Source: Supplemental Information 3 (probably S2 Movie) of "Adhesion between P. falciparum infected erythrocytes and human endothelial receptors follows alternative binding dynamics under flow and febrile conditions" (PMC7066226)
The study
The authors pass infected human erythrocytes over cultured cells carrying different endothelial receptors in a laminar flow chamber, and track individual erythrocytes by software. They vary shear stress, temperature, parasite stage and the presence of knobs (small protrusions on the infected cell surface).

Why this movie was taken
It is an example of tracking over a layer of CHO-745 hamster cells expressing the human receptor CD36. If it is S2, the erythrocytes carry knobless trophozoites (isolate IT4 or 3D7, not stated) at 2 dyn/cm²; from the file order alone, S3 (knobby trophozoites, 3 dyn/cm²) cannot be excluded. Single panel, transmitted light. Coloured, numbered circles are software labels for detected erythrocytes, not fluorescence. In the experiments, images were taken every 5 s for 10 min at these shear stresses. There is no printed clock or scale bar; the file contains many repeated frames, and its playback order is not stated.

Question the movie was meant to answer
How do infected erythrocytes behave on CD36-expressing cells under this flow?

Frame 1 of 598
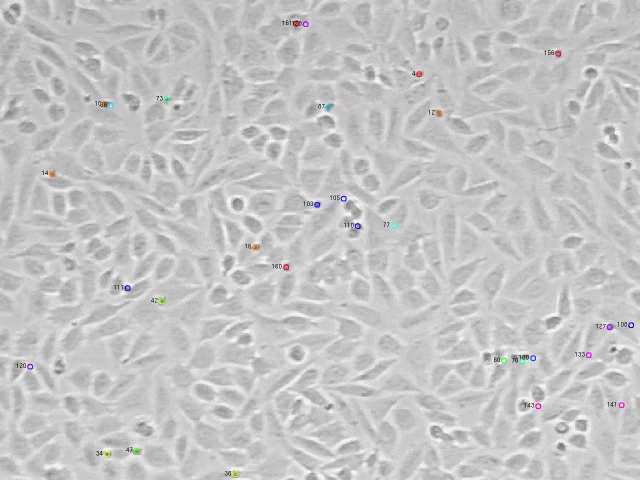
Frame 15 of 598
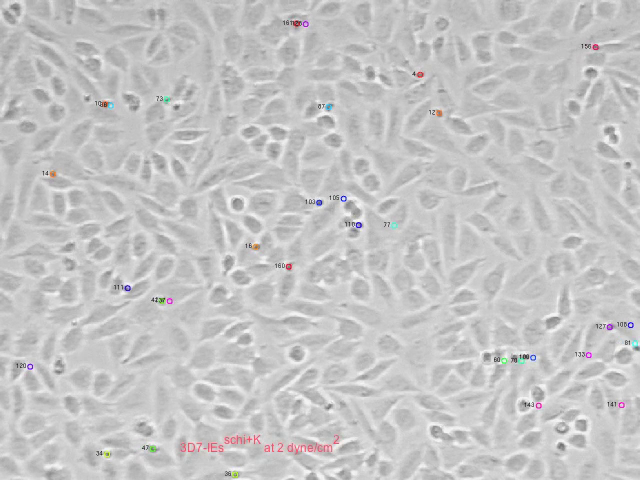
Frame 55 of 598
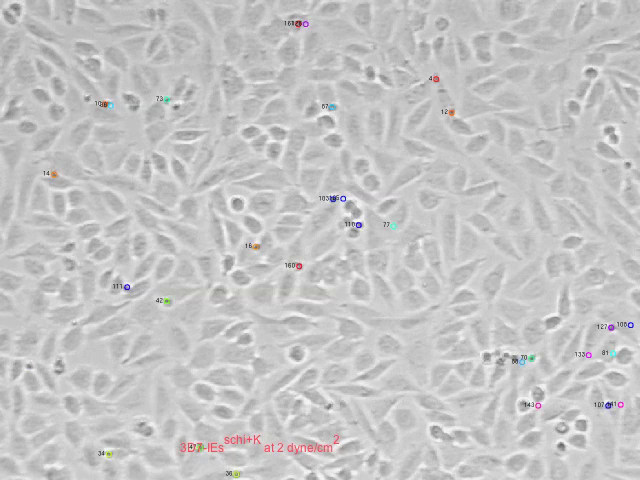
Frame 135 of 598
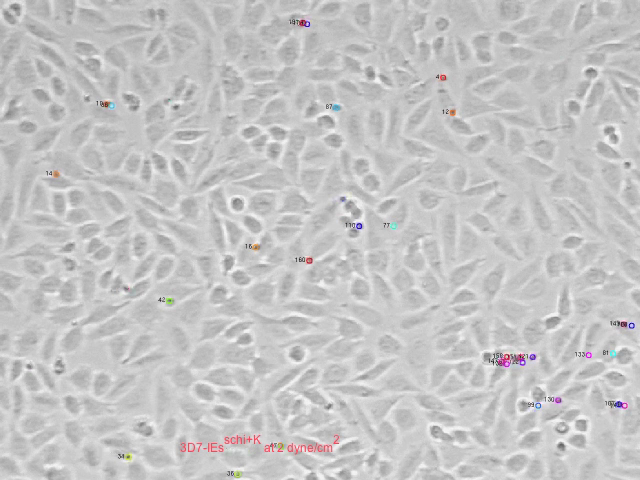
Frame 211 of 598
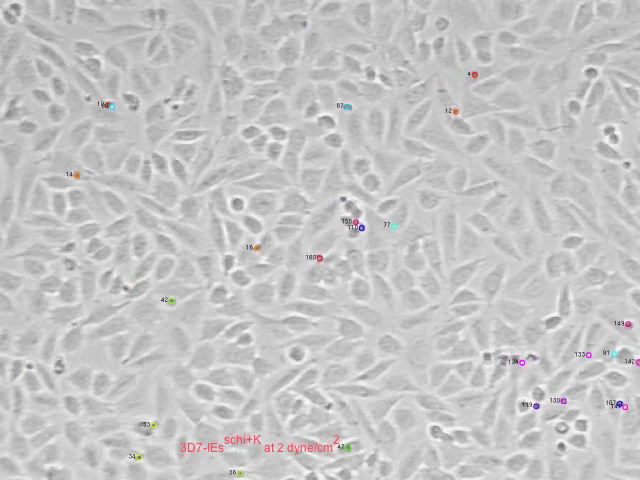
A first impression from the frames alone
Bound erythrocytes build up as a flow-aligned train on the lee side of one persistent body, and the cluster is not depleted although it sheds cells. Seen: the upstream-most dark body of this cluster stays fixed from first to last frame. Other bodies gather on its downstream side, in line with the direction of creep. Bodies leave the leading edge around 222-265, 341-361, 443 and 511-577, yet the cluster looks at least as full at the end as at the start. In the sampled frames no creeping cell reaches it from upstream; 79/21 approaches on the same line but has not arrived. Inference: replacements probably land from the flow in the wake of bound cells, a secondary capture. Strings of this kind are known for leukocytes rolling downstream of adherent cells. Simple blocking would pile cells on the upstream side instead. A CD36-rich CHO cell under the cluster, mutual stickiness between infected cells, or reversed playback are alternatives.

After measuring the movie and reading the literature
Malaria-infected cells gather behind one fixed body
In one movie, malaria-infected red cells repeatedly appear just downstream of one immobile body, form a short row along the flow and leave from its front while the row refills; similar one-sided rows sit behind a few, but not most, raised bodies in two related movies.

What could not be tested comes first: flow, height and CD36 under the cluster were not imaged, so the cause is inference. The test of the proposed mechanism, more landings behind bound cells, came out negative but weak: 1 of 26 landings, 0.32 expected, with a detector that caught only 2 of about 7 visible arrivals at the cluster.

The observation itself stands for one cluster in one movie, captioned knobby 3D7 schizonts at 2 dyn/cm2. A dark body stays within about 2 px in all 51 clear images. Infected erythrocytes occupy its downstream side in 146 of 200 images and its upstream side in 1 of 200. About seven times a body appears against its lee edge; about four times the leading body rolls away. Nothing is seen creeping in from upstream. By eye there are more bodies late than early, but occupancy by thirds falls slightly (0.37, 0.33, 0.27), with labels hiding much of the row. 'Refilled' is sound, 'growing' is not.

Playback direction threatened everything, because tracker numbers start on the last image. MOESM7 and MOESM1 share one field, and the end of the 3 dyn/cm2 file matches the start of the 2 dyn/cm2 file (5 of 11 cells, null 0.19). With stress stepped down as listed, these files play forward; that the main file does too is inferred.

Similar rows stand behind several bodies in MOESM2 and MOESM1. They are a minority. Among 90 automatically chosen raised bodies the lee side is busier at 52 and quieter at 29 (p=0.011), but only one of three movies is significant alone, and 11 bodies exceed the random 95th percentile on the lee side against 5 upstream. So lee-side capture by the body is the leading account (about 45%), a sticky or CD36-rich cell beneath the main rival (30%), and capture by bound erythrocytes possible (20%).

The paper does not discuss this; Fig. 2B plots dense tracks at the same place and Fig. 3 pools distances. The nearest known result is that tumour cells are captured on the downstream side of adherent neutrophils (PMC3281875). What remains new is the same pattern with infected erythrocytes on CD36 cells, at a few sites.

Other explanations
1. CD36-rich or sticky CHO cell under the cluster (30%). For: only a minority of bodies carry rows. Against: sharp start at the lee edge. Receptor not imaged.
2. Secondary capture by already bound erythrocytes, the first reader's inference (20%). For: arrivals touch the cluster. Against as a general rule: of 26 detected landings only 1 had a bound body 6-35 px upstream and 0 downstream; random expectation 0.32, 97.5% limit 2. The detector missed about 5 of 7 visible arrivals here, so this null is weak.
3. Cells jumping in from upstream between images (under 5%): not seen in kymographs but a jump within one interval cannot be told from a landing.
4. Reversed playback (about 5%). For: labels are numbered in raster order from the LAST image. Against: so are MOESM1 and MOESM7, which share a field; the end of the 3 dyn/cm2 file matches the start of the 2 dyn/cm2 file (5 of 11 cells, shifted null 0.19, max 2; other pairings 0/2, 0/2, 1/11). This gives forward playback only if stress was stepped down, as Methods list it. Extension to the main file is inference; its own 3 dyn/cm2 partner is not supplied.
5. Label artefact: label text makes false dark blocks in kymographs, but bodies are plain in unlabelled images.

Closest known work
PMC3281875 (opened), nearest: reports that moving tumour cells tend to be captured by an adherent neutrophil on its downstream side, not upstream or lateral, and links this to lower drag when cells touch. Same: lee-side capture by an adherent body in shear. Different: tumour cell and neutrophil, no infected erythrocytes, no CD36, no refilling row.
PMC7066226 (opened): the source; same movie, no lee-side rows described.
PMC2754995 (opened, keyword passages only): infected erythrocytes on endothelium under flow; no relevant passage.
PMC6269544 (abstract opening only): single infected erythrocyte dynamics.
Leukocyte strings by secondary capture: recalled; founding papers not returned by searches.
Left as new: the same one-sided capture pattern for infected erythrocytes on CD36 cells, at a few sites.

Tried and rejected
Dark area as a cell count (label text and masks corrupt it). Tracker numbers as a clock (they run from the last image). MOESM8/7 HBEC file as direction control: fills with cells in file order but has no tracker labels. ICAM-1 movie as time arrow: no clear trend. Hand-picked sites (18 of 28 lee higher, p=0.03, 0.053 without the test site) replaced by automatic sites. General wake capture by bound erythrocytes: 1 of 26 landings, not above chance.

